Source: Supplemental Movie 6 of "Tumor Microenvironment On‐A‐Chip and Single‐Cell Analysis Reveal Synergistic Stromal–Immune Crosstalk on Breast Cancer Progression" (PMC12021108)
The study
The authors build a 3D microfluidic model in which triple-negative breast cancer cells (Sum159) in a collagen I/Matrigel tumour region lie next to a collagen I stroma region. The stroma is left without cells or loaded with patient-derived cancer-associated fibroblasts (CAFs), THP-1-derived macrophages, or both, to test how these cells affect the cancer cells.

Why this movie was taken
It is the triculture (Tri) condition, with both CAFs and macrophages, filmed to follow the cancer cells; other movies show the other conditions or follow the other cell types. Sum159 cells express mCherry (red); CAFs and macrophages are unlabelled and seen only in the grey transmitted-light image. No drug is mentioned for this movie. Single panel, 10× objective, filming begun after about 48 h of culture, one frame every 45 min; printed clock (h:min) 00:00 to 16:30. Scale bar 50 µm. Numbered coloured dots and lines are manual tracks of individual cells. The frames do not label the regions or the unlabelled cell types.

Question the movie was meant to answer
How do individual cancer cells move in the 3D stroma when both CAFs and macrophages are present, in speed, distance and direction?

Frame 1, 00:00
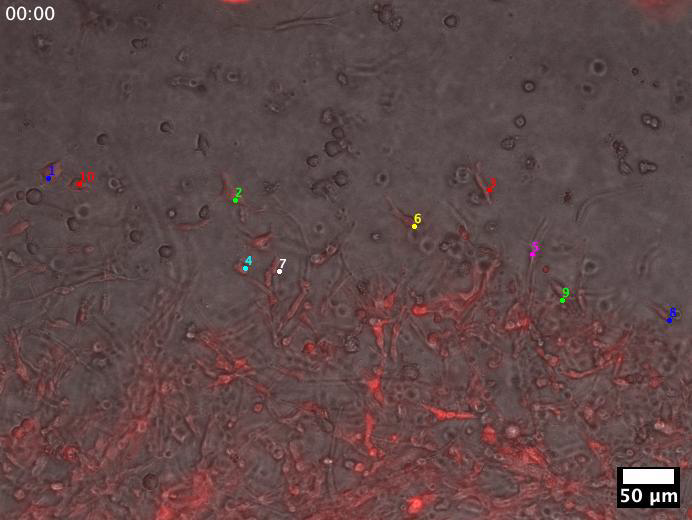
Triple-negative Sum159 cancer cells are already leaving the crowded tumour gel and entering the neighbouring collagen stroma, so filming starts with invasion under way after about 48 h of culture. The mCherry-positive cells pack densely on one side, which I take to be the tumour region, and thin out into scattered single cells, the farthest roughly 100 µm or more beyond the dense edge.

Many of these leaders are spindle-shaped and point away from the mass, which fits mesenchymal migration. In other 3D collagen work, such cells push out an actin-rich protrusion, grip fibres through integrins, pull the body forward with actomyosin, and widen tight pores with proteases.

The stroma also holds unlabelled cells. The long, thin ones are probably CAFs, which elsewhere align and remodel matrix and secrete invasion-promoting factors. The small rounded ones, about 10 µm across, are probably macrophages, which can supply chemoattractants and proteases, though shape alone cannot exclude dead cells or cancer cells with weak mCherry.

Ten cells at or ahead of the front are marked for tracking, to ask how fast, how far and how directly they travel with both partners present. Elongation here suggests polarity; one frame cannot show movement or its direction.

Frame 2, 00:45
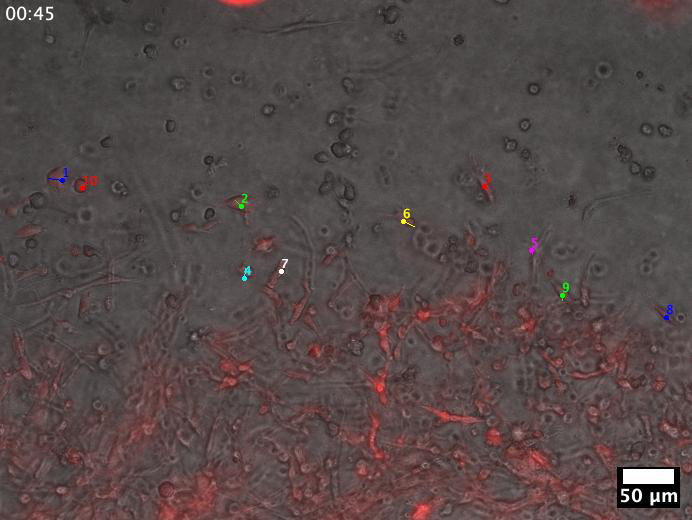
The leading Sum159 cells reshape in place more than they travel, and the dense front behind them makes no advance. The whole field shifts by about 6 µm, which accounts for much of the apparent movement. Relative to static neighbours, the bodies of cells 3, 4, 5, 8 and 9 stay within about 3 µm, although most of their track markers step about 10 µm, because a marker can sit at a different point along an elongated cell.

Cell 6 changes most. Its long outward process is gone, a sideways one has formed, and its body shifts about 7 µm while its marker moves 15–20 µm. Cell 2 changes from an outward-pointing spindle to a broader shape spread sideways with little net travel, perhaps retracting one protrusion and extending others to test new adhesions. Such reshaping probably reflects local fibre orientation, pore size and adhesion turnover.

Several rounded unlabelled cells also change position relative to their neighbours, which favours live, motile cells, probably macrophages, over debris. One step cannot establish persistence, or any influence of CAFs or macrophages.

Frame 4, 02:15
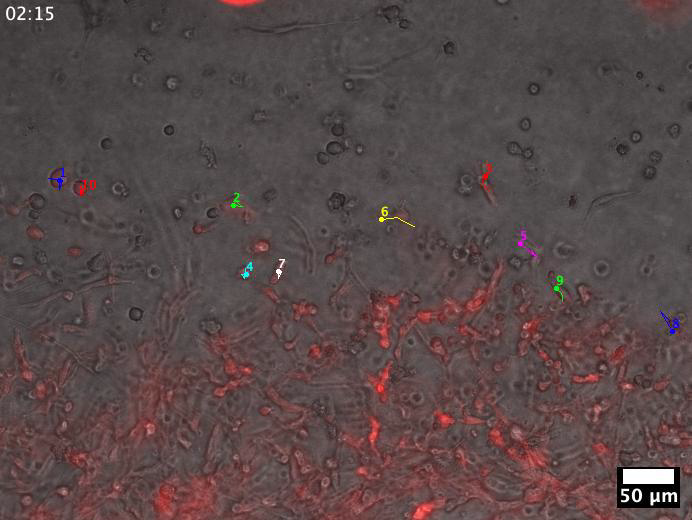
The front Sum159 cells keep rebuilding their processes rather than advancing together. Static neighbours hold position this time. Cell 5 gives up the two long processes on its outward axis and now has a compact body with branched processes reaching outward and sideways; the body itself stays put, so its marker follows the processes. Cell 8 makes the clearest body movement: it stays a spindle until 01:30, then withdraws its outward process and compacts about 13 µm nearer the mass. Cell 6's body shifts only about 5 µm while its marker runs roughly 20 µm along the sideways process. Cell 3's front spreads as a small fan over a fixed body, and cell 9 holds still.

Cell 1 loses its pointed end and rounds up, as does a bright mCherry-positive cell near cells 4 and 7. Loss of adhesion or preparation for division could both explain this. Inside the mass, a continuous mCherry-bright strand breaks into two shorter cells, suggesting that a contact or adhesion released and the cells contracted.

Rounded unlabelled cells, probably macrophages, regroup quickly, and several lie beside cell 3. The thin, CAF-like cells far out in the stroma barely move. Proximity alone does not show signalling.

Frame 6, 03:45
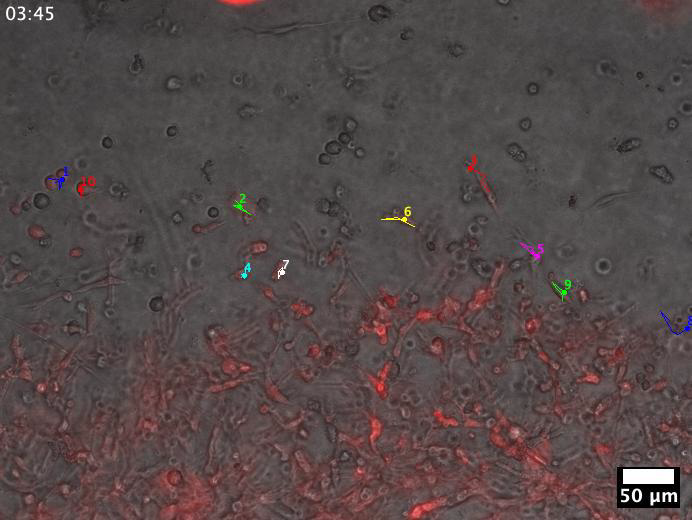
A Sum159 cell at the front divides. Cell 1 completes its rounding at 03:00, as a sphere about 16 µm wide, and by 03:45 it is two smaller mCherry-positive spheres that touch, about 14 µm between centres. Rounding followed by splitting fits mitosis better than an overlapping neighbour, although no chromosome label confirms it. In collagen gels, breast cancer cells of another line divide either rounded or elongated (PMC4872764); this one rounded fully despite the matrix around it.

Invasion stays undirected and the dense front holds. Cell 3 stretches from about 45 to 60 µm, mostly in the first 45 min, as its broad front narrows into a thin process ending in a small fan. Its body barely shifts, so protrusion is probably outrunning rear release. The bodies of cells 5 and 9 stay still while their markers move along them. Cell 6's body also scarcely moves as its marker reverses about 20 µm, so some of the travel I reported earlier was marker placement or a process extending and retracting. Cell 8's mCherry-positive body disappears after 03:00 with its marker at the field edge; it probably left the view, though death is possible.

Rounded unlabelled cells, probably macrophages, keep regrouping, some elongated and irregular, supporting active motility. The thin CAF-like cells remain nearly stationary.

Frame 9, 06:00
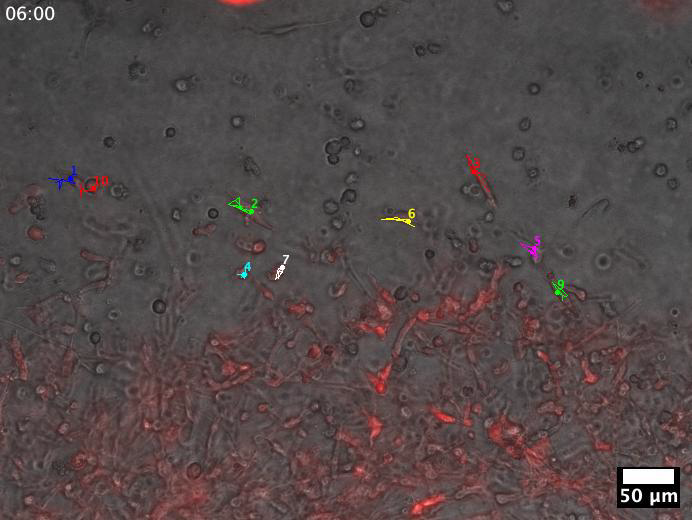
The two daughters of cell 1 spread and part, confirming that it divided. By 04:30 they lie end to end as two spindles, so they regain a migratory shape within about 45 min of splitting, and by 06:00 they are roughly 40 µm apart. One heads toward mCherry-positive cells nearer the mass; the other keeps the track and comes up to cell 10. Division therefore interrupts migration only briefly.

Cell 3's tip extends about 17 µm farther by 04:30, then slips back by under 10 µm while its body and rear hold. The process is mostly kept, so its front adhesions probably loosen without failing; the larger jump of its marker is along the shaft. Cell 2's marker jumps about 22 µm back as a tail extends toward the mass, suggesting repolarisation before the body moves. A neighbouring mCherry-positive cell reaches a process to cell 9, whose body stays still, as does cell 6's. Cell 7 shortens toward a rounder shape.

Rounded unlabelled cells, probably macrophages, sit against mCherry-positive cells at the front and inside the mass. One CAF-like cell farther out than cell 5 shortens and bends late on, so not all are static, though a focus change could contribute.

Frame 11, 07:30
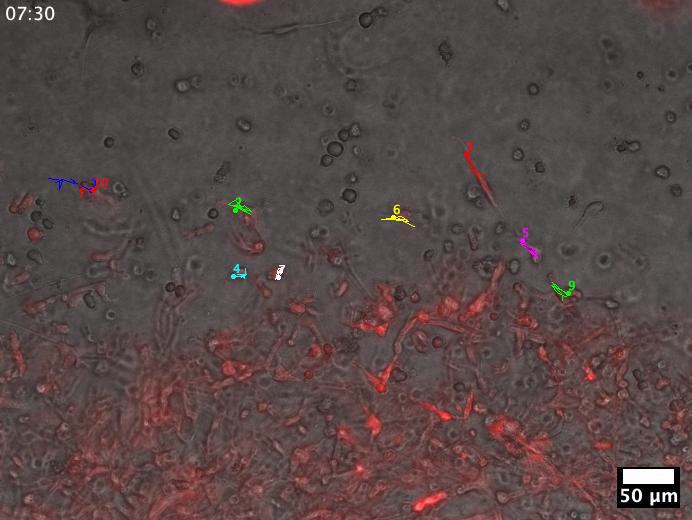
Cell 3 renews its push into the stroma, while most other tracked Sum159 bodies stay where they are. Its tip holds at 06:45 and then runs about 15–20 µm outward and sideways in a single step, over a fixed body, making a spindle about 80 µm long. The process keeps its axis, perhaps because it follows the same fibre path; net movement still needs the body and rear to follow.

The tracked daughter of cell 1 shifts roughly 20 µm sideways, touches cell 10 at 06:45 and then overlaps it, while cell 10 stays in place. Contact is possible, but they could lie at different depths. The other daughter comes to rest among mCherry-positive cells nearer the mass. Cell 9's neighbour now lies across it. Cells 5 and 9 do not move bodily; their markers shift along a long outward process and an elongated body. Cell 7 keeps rounding in place.

Within the dense region, two bright mCherry-positive cells lengthen in different directions, so shape change there is active but not aligned toward the stroma. Rounded unlabelled cells, probably macrophages, keep regrouping nearby; no consistent effect on cancer-cell heading is visible.

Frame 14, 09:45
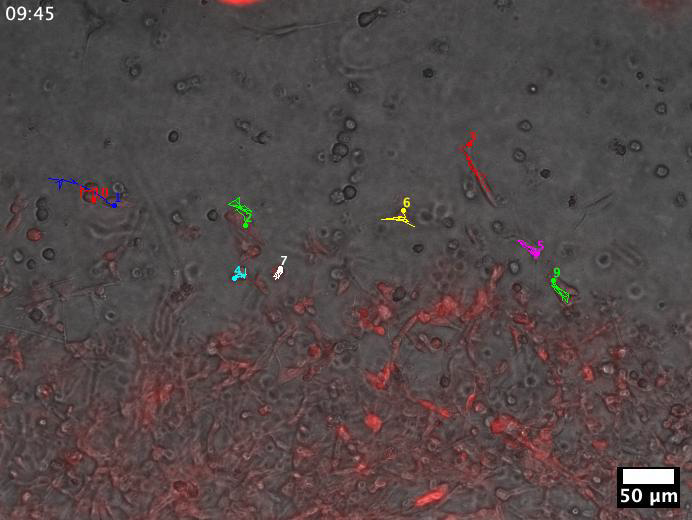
A second front Sum159 cell divides. Cell 10 is a round body about 17 µm wide by 09:00, and at 09:45 it has become two touching round mCherry-positive bodies, repeating cell 1's sequence. Cancer cells in the stroma are therefore proliferating while they invade, and the dense front still holds.

Cell 1's tracked daughter slides past cell 10, mostly in the first 45 min, and ends about 30 µm beyond it, which argues against lasting attachment between them. Cell 2 waits, then backs up nearly 20 µm with its whole body, so its retreat is now real. Cell 3's tip sways by about 10 µm over a fixed body, without relocating. Cells 5 and 9 also stay in place while their markers step up to 20 µm along their processes; cell 9 and its neighbour now lie side by side, and a thin process reaches outward from the pair at 09:45. Cell 6 drops its sideways process and starts a new one outward.

The bent CAF-like cell beyond cell 5 straightens into a long, thin process, so its shortening was probably reversible. Rounded unlabelled cells, probably macrophages, keep regrouping without an evident effect on cancer-cell heading.

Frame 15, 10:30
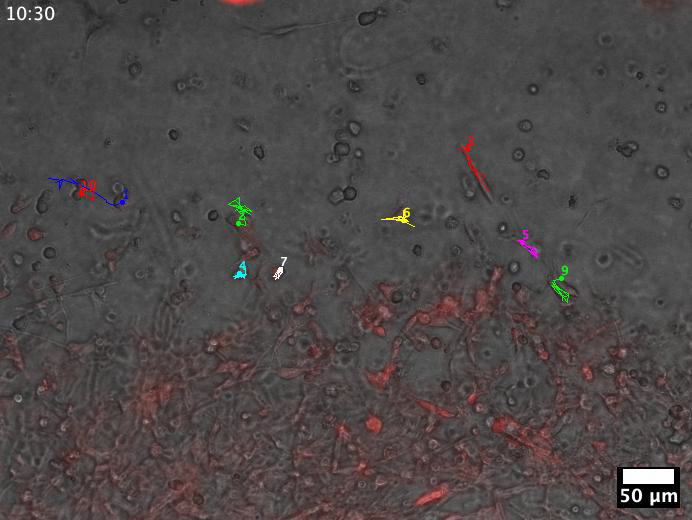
The daughters of cell 10 still touch, about 12 µm between centres, and have not yet spread. The pair shifts roughly 12 µm one way while cell 1's daughter continues about 8 µm the other, further weakening any lasting attachment between the two tracks. The dense front stays put.

Elsewhere the bodies hold. Cell 3's tip swings a little sideways with body and rear fixed. Cell 5's marker advances about 16 µm, but its body and long process hardly change. Cell 6's marker falls back while its new outward process persists. Cell 9's marker shifts sideways beside a stationary body paired with its neighbour, and cells 2, 4 and 7 only fidget. Anchored bodies with mobile processes suggest that these cells sample the matrix without gaining the traction or rear release to move.

Inside the mass, one small mCherry-positive spindle shortens and rounds, probably releasing an adhesion. mCherry dims across the whole field here, so brightness changes say nothing about single cells; the CAF-like cell beyond cell 5 also turns faint, probably a focus effect. Rounded unlabelled cells, probably macrophages, keep regrouping without evidently steering their cancer neighbours.

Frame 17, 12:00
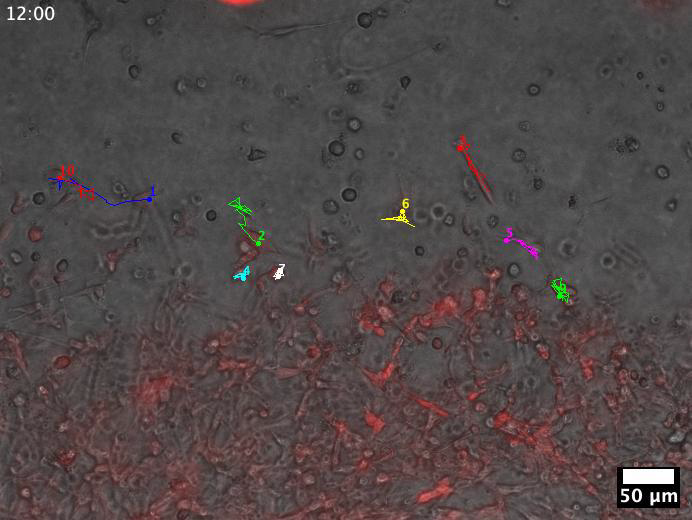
The daughters of cell 10 separate and the strongest movement is sideways along the stroma, while the dense front holds. By 11:15 they are two spindles, and by 12:00 they are nearly 30 µm apart: the tracked one goes outward and sideways, its sister back toward the mass side. As with cell 1, division is followed quickly by migration. Cell 1's daughter moves its whole body about 25 µm the other way, leaving the two tracks about 90 µm apart. Its persistence is hard to reconcile with simple shuttling, so stable polarity or fibre guidance is plausible.

Cell 2 drops nearly 30 µm toward the mass, mostly in the first 45 min, and now adjoins or overlaps an mCherry-positive body. Cell 6 lengthens its outward process to roughly 30 µm, with little body movement so far. Cells 3, 5 and 9 stay anchored; the 16–17 µm marker steps of cells 5 and 9 run along processes or bodies already there. Cells 4 and 7 barely move.

Inside the mass, a rounded mCherry-bright cell becomes angular without dividing, probably re-forming adhesions and protrusions. A cluster of rounded unlabelled cells, probably macrophages, disperses in the stroma, with no matching turn by the tracked cells.

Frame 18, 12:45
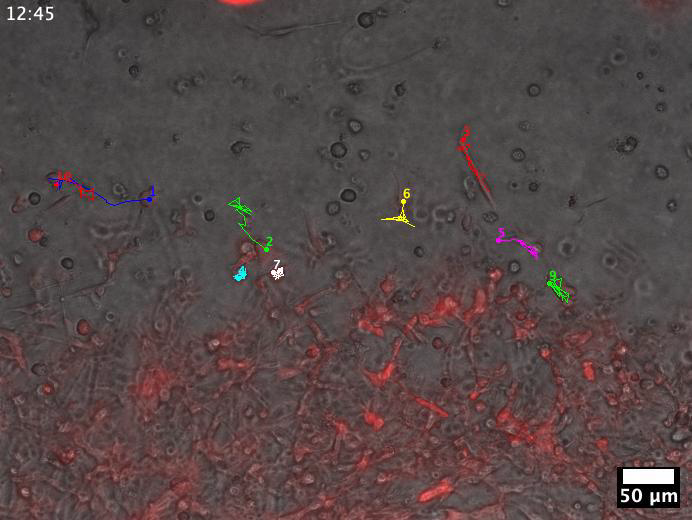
Cell 6 begins to move for real, as its body flows outward into the process it had extended, and the dense front behind still holds. Its marker gains about 10 µm, and this time the mCherry-positive cell body spreads outward with it.

Cell 1's daughter stops advancing at the front, but its rear pulls in by about 9 µm and the cell becomes shorter and rounder. Its run therefore ends with the rear catching up rather than the front slipping back; in other cancer cells in 3D matrix, RhoA-driven contraction at the rear powers this step (PMC6863396). Cell 3 shows the opposite, sending a thin spike about 10 µm farther along its old axis over a fixed body. Cells 5 and 9 stay put, their marker steps of 8–16 µm running along the cells. Cell 2 slides about 10 µm farther toward the mass and sideways. Cell 10's daughter stays in the stroma while its sister, now a thin spindle, drifts toward the mass side. Cells 4 and 7 barely move.

At the edge of the mass, one rounded mCherry-positive cell lengthens into a spindle, probably extending a protrusion while still anchored. Rounded unlabelled cells, probably macrophages, again shift position, but these mixed headings do not reveal a shared guiding cue.

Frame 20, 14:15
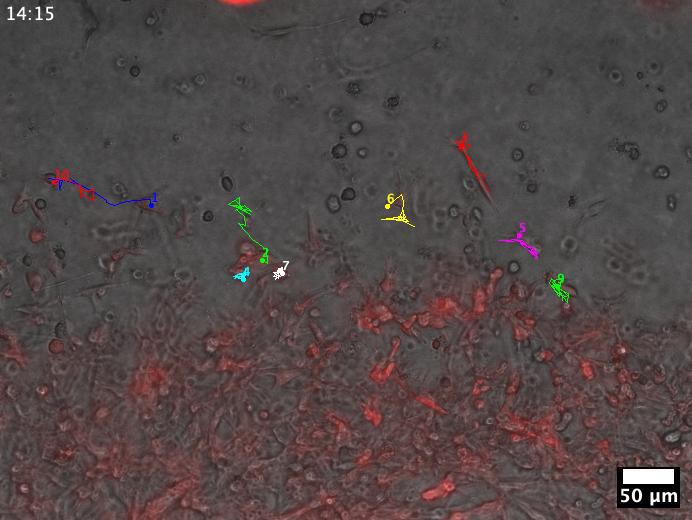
Cell 6 completes a true step into the stroma, while cell 5 begins to withdraw, and the dense front holds. By 13:30 cell 6's whole body lies about 10 µm farther out with its rear released; it then holds as its marker swings sideways. Cell 5's long process shortens by roughly 10 µm by 14:15 over a body that has not moved, so it loses reach rather than ground. Weakened adhesion at the process tip could explain this.

Cell 2 steps another 15 µm or so toward the mass, then slightly sideways. Cell 1's daughter pauses, then becomes a slender spindle again about 6 µm nearer the mass, so it probably keeps some polarity. Cell 3's tip sways without advancing, and cell 9 and its neighbour remain side by side in place. Cell 10's tracked daughter barely moves, while its sister reaches the mCherry-positive cells on the mass side.

A rounded unlabelled cell, probably a macrophage, travels almost 40 µm toward the tumour region, mostly early and while tapered. That fits faster amoeboid-like migration, and no tracked cancer cell clearly follows or avoids it.

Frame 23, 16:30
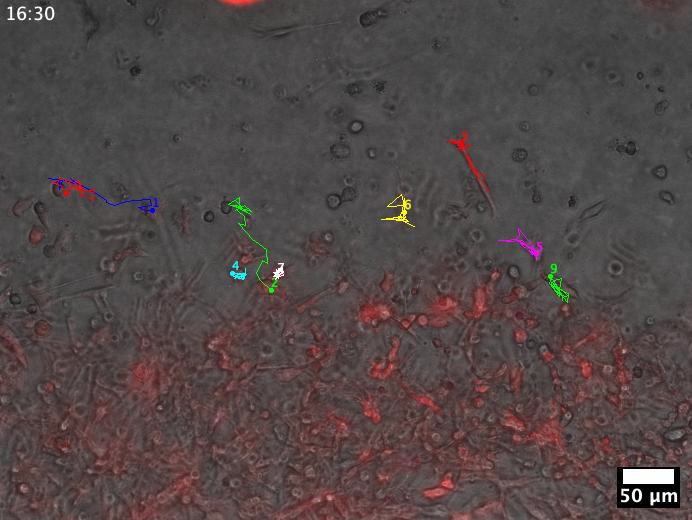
The recording ends with the Sum159 cells still active but not invading together, and the dense front holding. Cell 2 travels about 30 µm farther toward the mass over three steps and spreads beside cell 7 at its edge. This sustained return suggests stable polarity, perhaps along looser or already remodelled matrix.

Cell 5 withdraws most of its long process by 15:45 and ends with a short stub on an almost unmoved body. Cell 6 stretches along the outward axis into a spindle of about 40 µm. Cell 3's tip swings about 11 µm sideways and returns, leaving a cell 80–90 µm long on a body that has hardly moved. Cell 9 stays beside its neighbour. Cell 1's daughter reshapes and shifts back and forth, and cell 10's daughter rounds up and shifts back about 10 µm; whether it will divide again cannot be seen.

Over the whole movie, only cell 1's daughter and cell 2 relocate far, one sideways and one backward, while most others extend and retract around fixed bodies. Local adhesion and matrix geometry probably dominate over one shared gradient. Any CAF or macrophage effect needs comparison with the other cultures.

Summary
Triple-negative Sum159 cells had already entered the stroma when filming began, and over 16.5 h the dense tumour front held while scattered cells ahead of it divided, reshaped and occasionally relocated. Cell 1 rounded up by 03:00 and split by 03:45; cell 10 did the same by 09:45. Both pairs of daughters became spindles and moved apart within about 45–90 min. Cell 1's tracked daughter slid along the stroma, fastest between 10:30 and 12:00, then stalled from 12:45. Cell 2 dropped back from about 09:45 and adjoined the mass by 16:30. Cell 6 made a small outward step between 12:00 and 13:30. Cell 3 pushed out a long thin process, and cell 5 held one and withdrew it after 13:30, both over nearly fixed bodies. Cell 9 stayed beside a neighbour, cells 4 and 7 stayed in place, cell 7 rounding, and cell 8 was lost after 03:00. Rounded unlabelled cells, probably macrophages, regrouped continually, while thin CAF-like cells mostly stayed put, one reversibly bending. Neither visibly steered the tracked cancer cells.

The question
Partly. In this triculture, track markers step often 8–25 µm per 45 min (roughly 10–30 µm/h), but much of this is placement along elongated cells. The bodies of cells 3, 5 and 9 stay within about 5 µm, and cell 4 within about 8 µm, for 16.5 h, so marker speed overstates their migration. True relocation is clear for cell 1's daughter (about 105 µm sideways in all, including drift and the division) and cell 2 (about 95 µm toward the mass), each reaching roughly 16–19 µm/h at best (10:30 to 12:00), and small for cell 6 (about 10 µm outward). Cell 3's 50 µm track is process extension. No common heading appears. The early drift of about 6 µm is included in raw tracks, and tracks 1 and 10 each follow one daughter after division. Ten selected cells in two dimensions, without controls here, cannot reveal CAF or macrophage effects.

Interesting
1. Two of ten tracked front cells divide in the stroma and their daughters soon migrate apart (03:00 to 06:00, 09:00 to 12:00). Division may seed dispersal, since daughters start with opposed polarity. I am confident that cell 1 divided and fairly confident for cell 10; the wider meaning is a guess. A chromatin label and tracking of all daughters, with and without CAFs and macrophages, would test it.

2. Cell 3 lengthens from roughly 45 to 80–90 µm while its body hardly moves (00:00, 07:30, 16:30). Rear release, rather than protrusion, may limit invasion; cell 1's daughter, whose rear does pull in (12:45), is the contrast. I am confident of the stretch, less so of the cause. Imaging adhesions and collagen fibres, or cutting the rear with a laser, would test this; a freed rear should spring forward.

3. Cell 2 returns to the mass (09:45 to 16:30), so invasion may be reversible, perhaps through attraction to the tumour edge or easier, remodelled matrix. Confidence in the return is moderate, since its body can be followed, and low for the cause, given one cell. Sparse multicolour labelling, 3D tracking and comparison with stroma lacking CAFs or macrophages would test it.

